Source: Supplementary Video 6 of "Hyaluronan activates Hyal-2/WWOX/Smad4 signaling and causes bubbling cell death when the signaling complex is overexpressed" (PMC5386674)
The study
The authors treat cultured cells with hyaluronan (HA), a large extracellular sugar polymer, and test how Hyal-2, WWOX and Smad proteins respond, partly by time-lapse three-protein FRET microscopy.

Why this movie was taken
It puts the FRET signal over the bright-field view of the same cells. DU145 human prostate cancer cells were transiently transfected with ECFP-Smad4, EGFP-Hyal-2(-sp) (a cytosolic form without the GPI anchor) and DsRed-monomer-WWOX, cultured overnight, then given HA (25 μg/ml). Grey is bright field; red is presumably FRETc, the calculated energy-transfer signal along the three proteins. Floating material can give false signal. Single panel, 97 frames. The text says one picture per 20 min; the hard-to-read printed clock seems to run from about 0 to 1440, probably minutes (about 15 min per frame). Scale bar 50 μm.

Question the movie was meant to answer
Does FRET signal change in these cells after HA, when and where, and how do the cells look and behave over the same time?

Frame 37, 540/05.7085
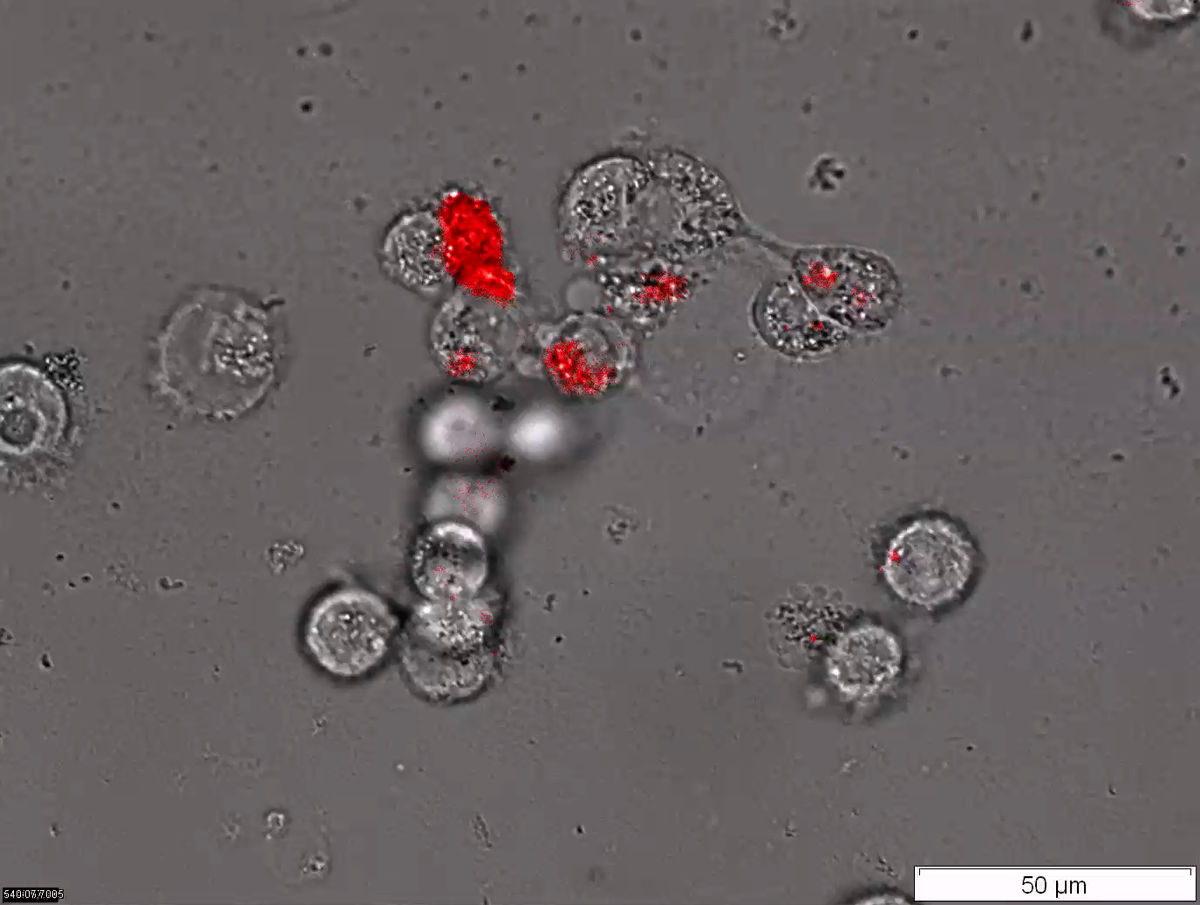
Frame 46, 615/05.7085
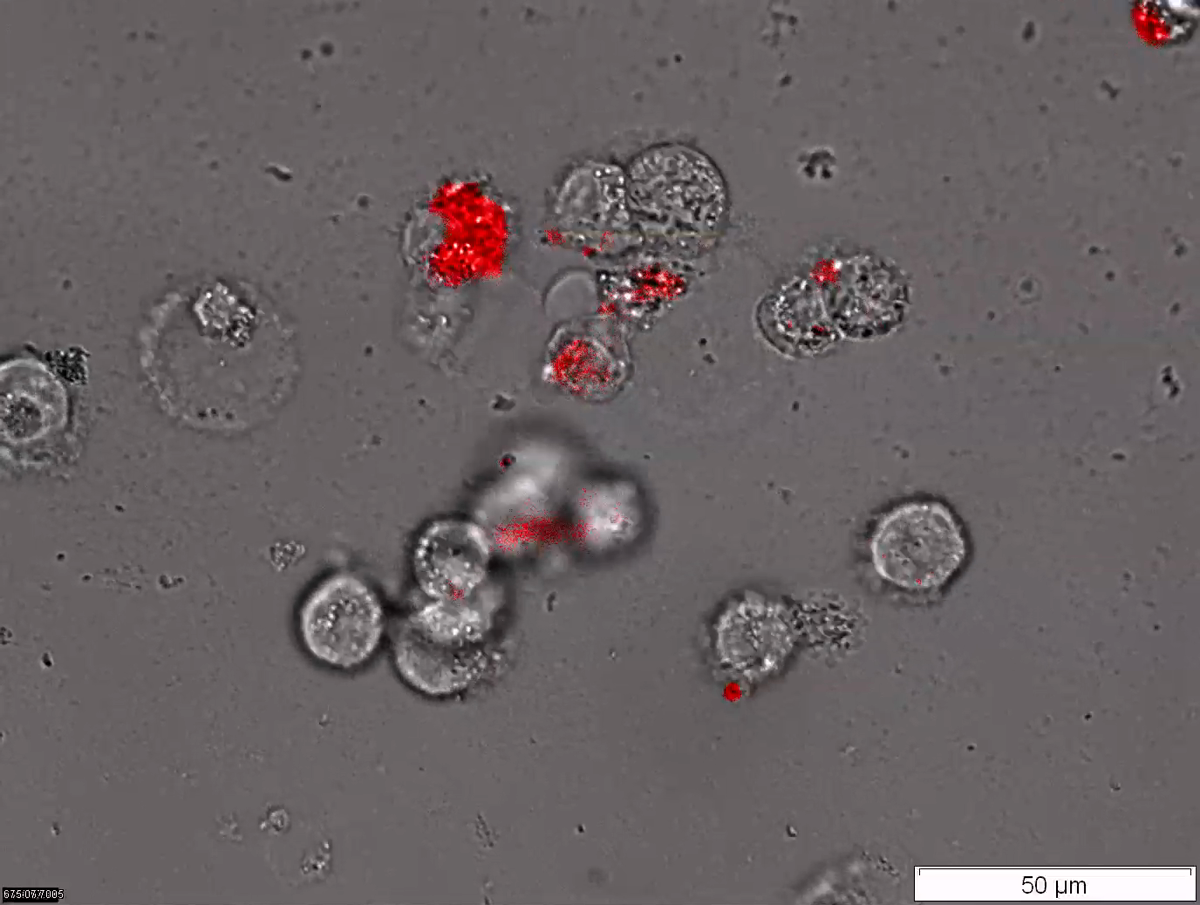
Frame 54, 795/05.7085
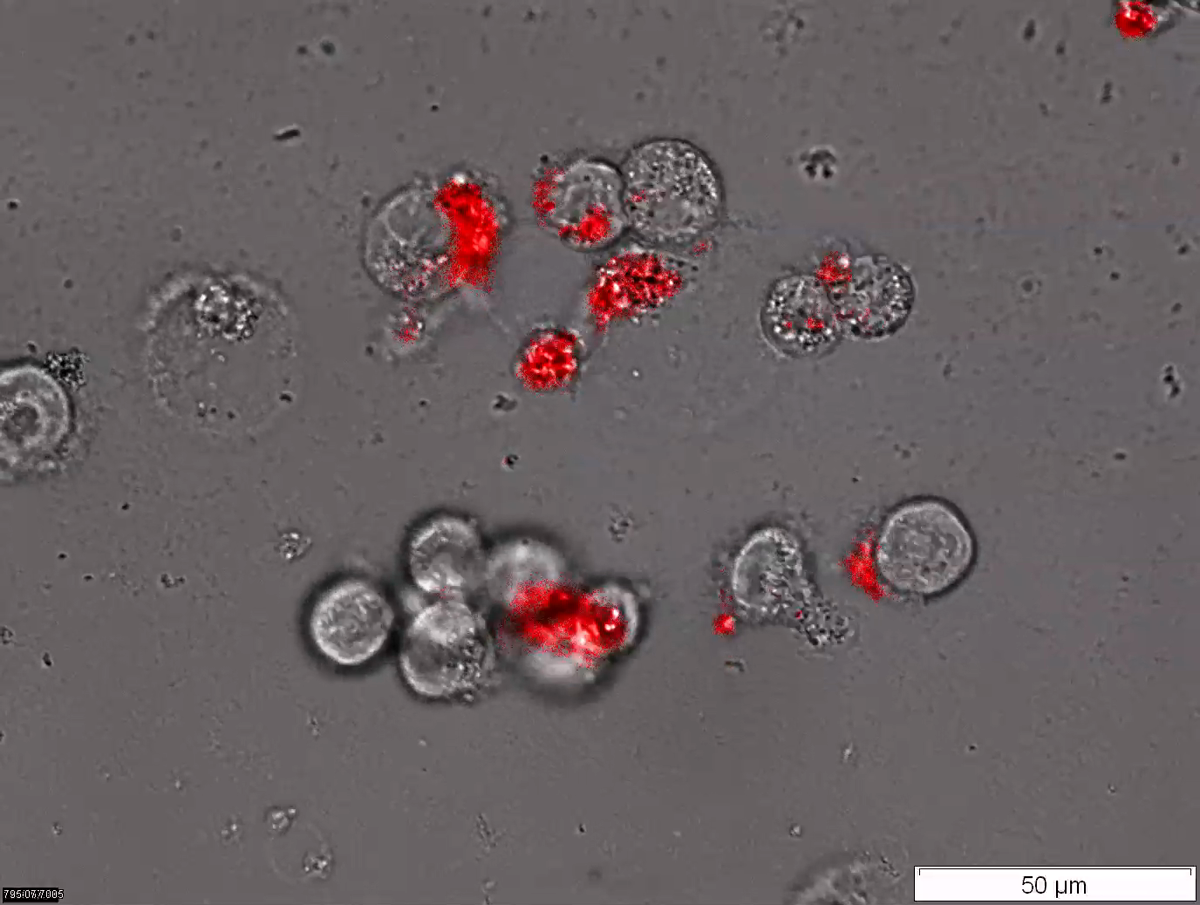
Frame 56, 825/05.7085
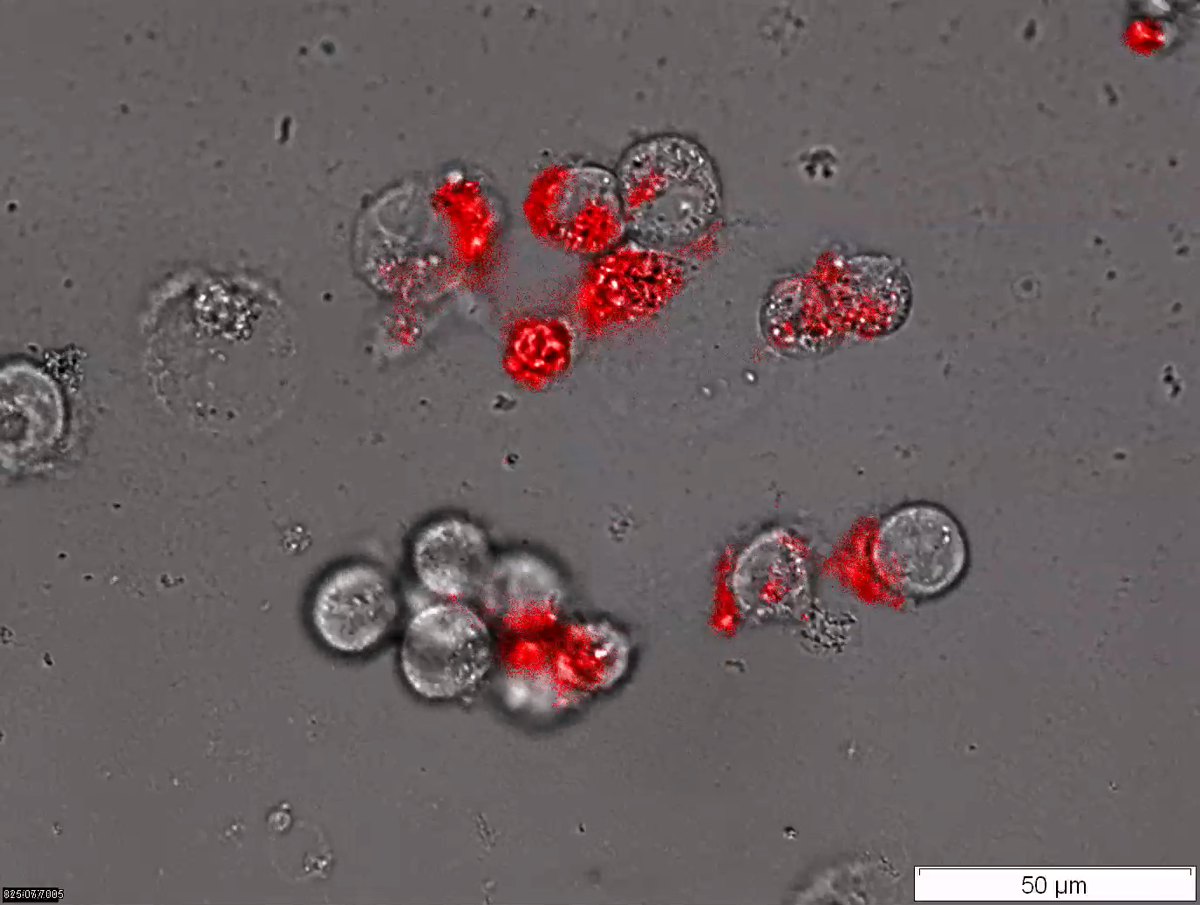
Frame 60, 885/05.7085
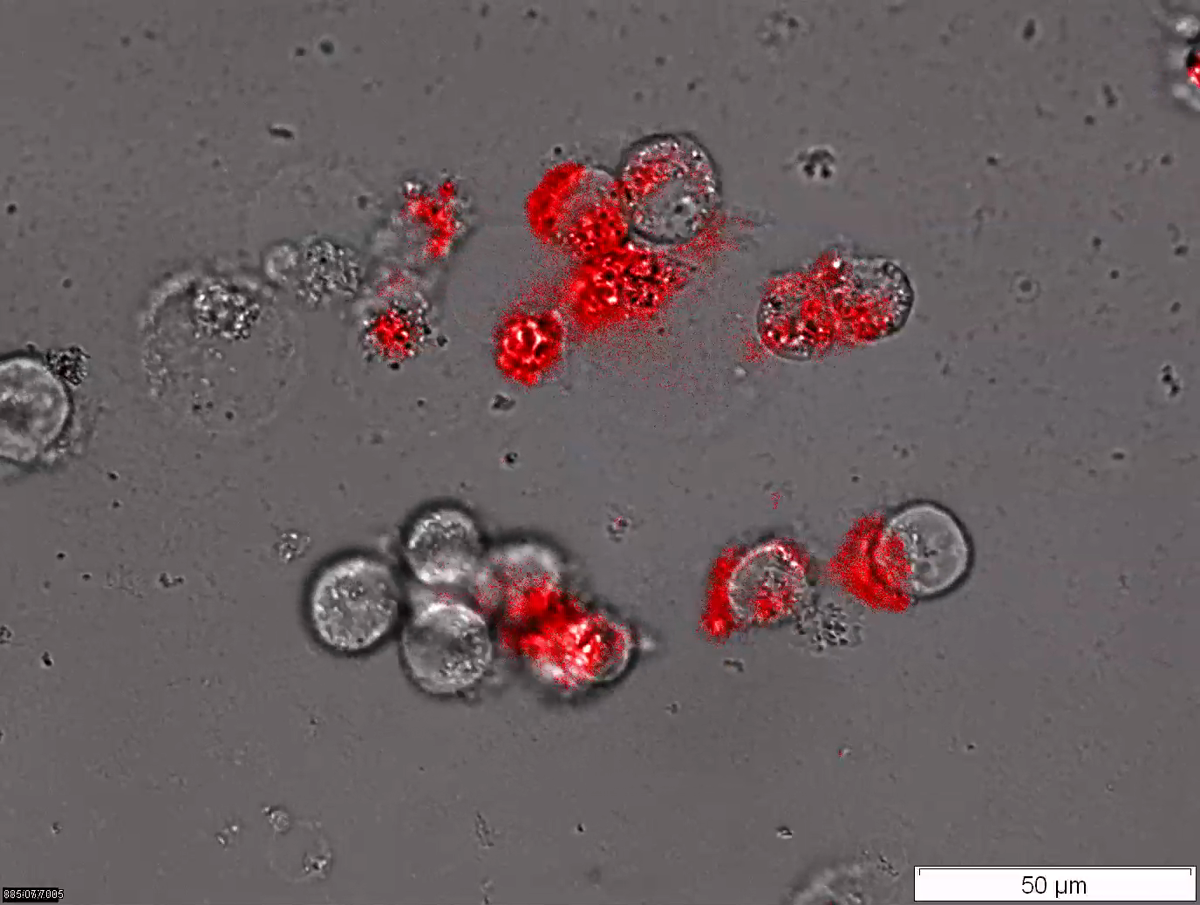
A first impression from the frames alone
FRETc appears in a cell corpse hours after the cell has flattened into a ghost. The lower doublet cell loses almost all FRETc and becomes a pale ghost by about frame 42. The remnant shows essentially none through frames 44-50. A patch then appears by frame 53, and by frames 58-60 there is a compact bright core about 6-7 µm across, ringed by dark granules that stay outside the signal. A gain after apparent rupture is hard to read as hyaluronan signalling. Inference: residual proteins become crowded or aggregate onto a remnant, possibly nuclear, or dying material becomes autofluorescent. The field brightens over the same hour, so a threshold change may explain part of it. The notes describe the compact core but do not draw out that the signal follows the ghost.

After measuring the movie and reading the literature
Dead cell's leftovers regain signal as they clump
In one of five ballooned cells that we could follow, a cell lost its red protein-interaction signal, flattened into a pale ghost, and lit up again hours later as its neighbour collapsed and the remains balled up, so the return may be leftover material crowding or mixing rather than signalling in a living cell.

The cause cannot be tested here: there are no raw fluorescence channels, viability dye or lifetime data, and the event is one remnant.

The observation itself holds. The lower cell of the upper-left doublet loses its red patch at frames 38-41 (357 to 0 pixels) as a round swollen cell becomes a pale film. Video 5, the FRETc-only rendering of the same cells, agrees (503 to 0). The remains then light up: 130 pixels at frame 54, 338 at 56, 1062 at 57, 1605 at 58, and stay lit to the end. Video 5 shows a weak return from about frame 46, so the ghost was not strictly dark at frames 46-50.

Other cells in this movie redden over frames 53-60, so the early rise is confounded. At frames 56-57 the remnant rises 3.1-fold against 0.9 to 1.8-fold in five other regions; in video 5, 4.6-fold against 0.8 to 1.3-fold. That step is mostly local. Cell-free background is flat in both renderings; an earlier box that suggested a background change overlapped cells.

At the jump the swollen upper neighbour loses its outline, its granules slide left, and the thin remnant becomes a granular ball 7.5-9 um across. Texture outside the red rises from 6.7 to 14.1 between frames 56 and 58 while dish-fixed particles stay steady. The simplest inference is that residue with leftover labelled protein gathered, becoming thicker and more crowded. Against this, red began returning before the balling-up, and texture fell at frames 54-56 as red rose. A close rival is material from the neighbour, whose red falls by more than the remnant gains. Autofluorescence is less likely: one unlabelled ghost and the moved granules stay dark.

It is not a general rule: of five ballooned cells followed, one shows full loss and return. A second, top-middle, dips and recovers in this movie, but video 5 does not show the dip. No independent movie repeats it.

The paper reports rising FRETc and bubbling death at 5-16 h. Fig. 7D steps up near 13 h, and Fig. 7H shows a different cell. The remnant is outside the drawn region by frame 58. The supplement warns that floating dead cells give false signal; what is left as new is an attached corpse losing and regaining it, once. Searches found no report of the sequence, though corpses retaining organelles and nuclei condensing after bubbling are known. For this one remnant, the calculated signal rose in a cell that already looked dead, so that rise is not evidence of hyaluronan signalling.

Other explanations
1. Labelled material left by or passed from the upper neighbour (about 22%). For: upper red falls 4936 to 2471 px at frames 56-58 as the remnant gains 1267; a faint red bridge joins them. Against: thresholded areas are not protein amounts; the neighbour's moved granule cluster carries no red (0-20 px).
2. Display, threshold or DeltaF/F scaling alone (about 10%). For: five other regions change with it in the main movie, up to 1.8-fold at frames 56-57; video 5 is labelled DeltaF/F and saturates. Against: cell-free background is flat; video 5 jumps 4.6-fold in the remnant but 0.8 to 1.3-fold elsewhere.
3. Autofluorescence of dying material (about 6%). For: the group mentions unpublished death-regulated autofluorescence. Against: 1 unlabelled ghost and 1 moved granule cluster stay dark; that is only two objects.
4. Another object drifting in (about 4%). Against: a continuous patch at frames 49-57; 15-min gaps prevent proof.
5. Hyaluronan-driven complex formation (about 3%). Against: it follows apparent rupture and coincides with a mechanical event.
About 5% is left for causes not listed.

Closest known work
Nearest: PMC5386674 (opened; source). Same: bubbling death with rising FRETc, and a warning of false signal from floating dead cells. Different: no account of an attached corpse losing then regaining signal. What is left as new is that sequence, in one cell.
PMC5864757 (opened at search terms): same group's review of three-protein FRET; background and spectral correction described; mentions unpublished death-regulated autofluorescence; no corpse regaining signal in passages read.
PMC5138198 (opened at search terms): review of the same result; no post-rupture gain in passages read.
PMC4480731 (opened at search terms): bubbling death, condensed nuclei take up propidium iodide after the bubble; no FRET gain.
PMC10611922 (opened at search terms): pyroptotic corpses lose soluble protein but keep organelles; a different death, no later gain.
PMC9941493 (opened at search terms): autofluorescence-corrected FRET; method only.

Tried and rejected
Whole-field refocus: rejected, fixed particles steady. Additive background offset: rejected; my first background box overlapped the lower cells, and two cell-free boxes are flat. Texture in the blue channel was contaminated by the red overlay; re-measured on non-red pixels, the rise survives but a fall at frames 54-56 appears. A second example was sought in the top-middle cell: equivocal, as video 5 shows no drop. The fixed particle and top-right clump were not usable for normalisation. Searches found no FRET gain in corpses.

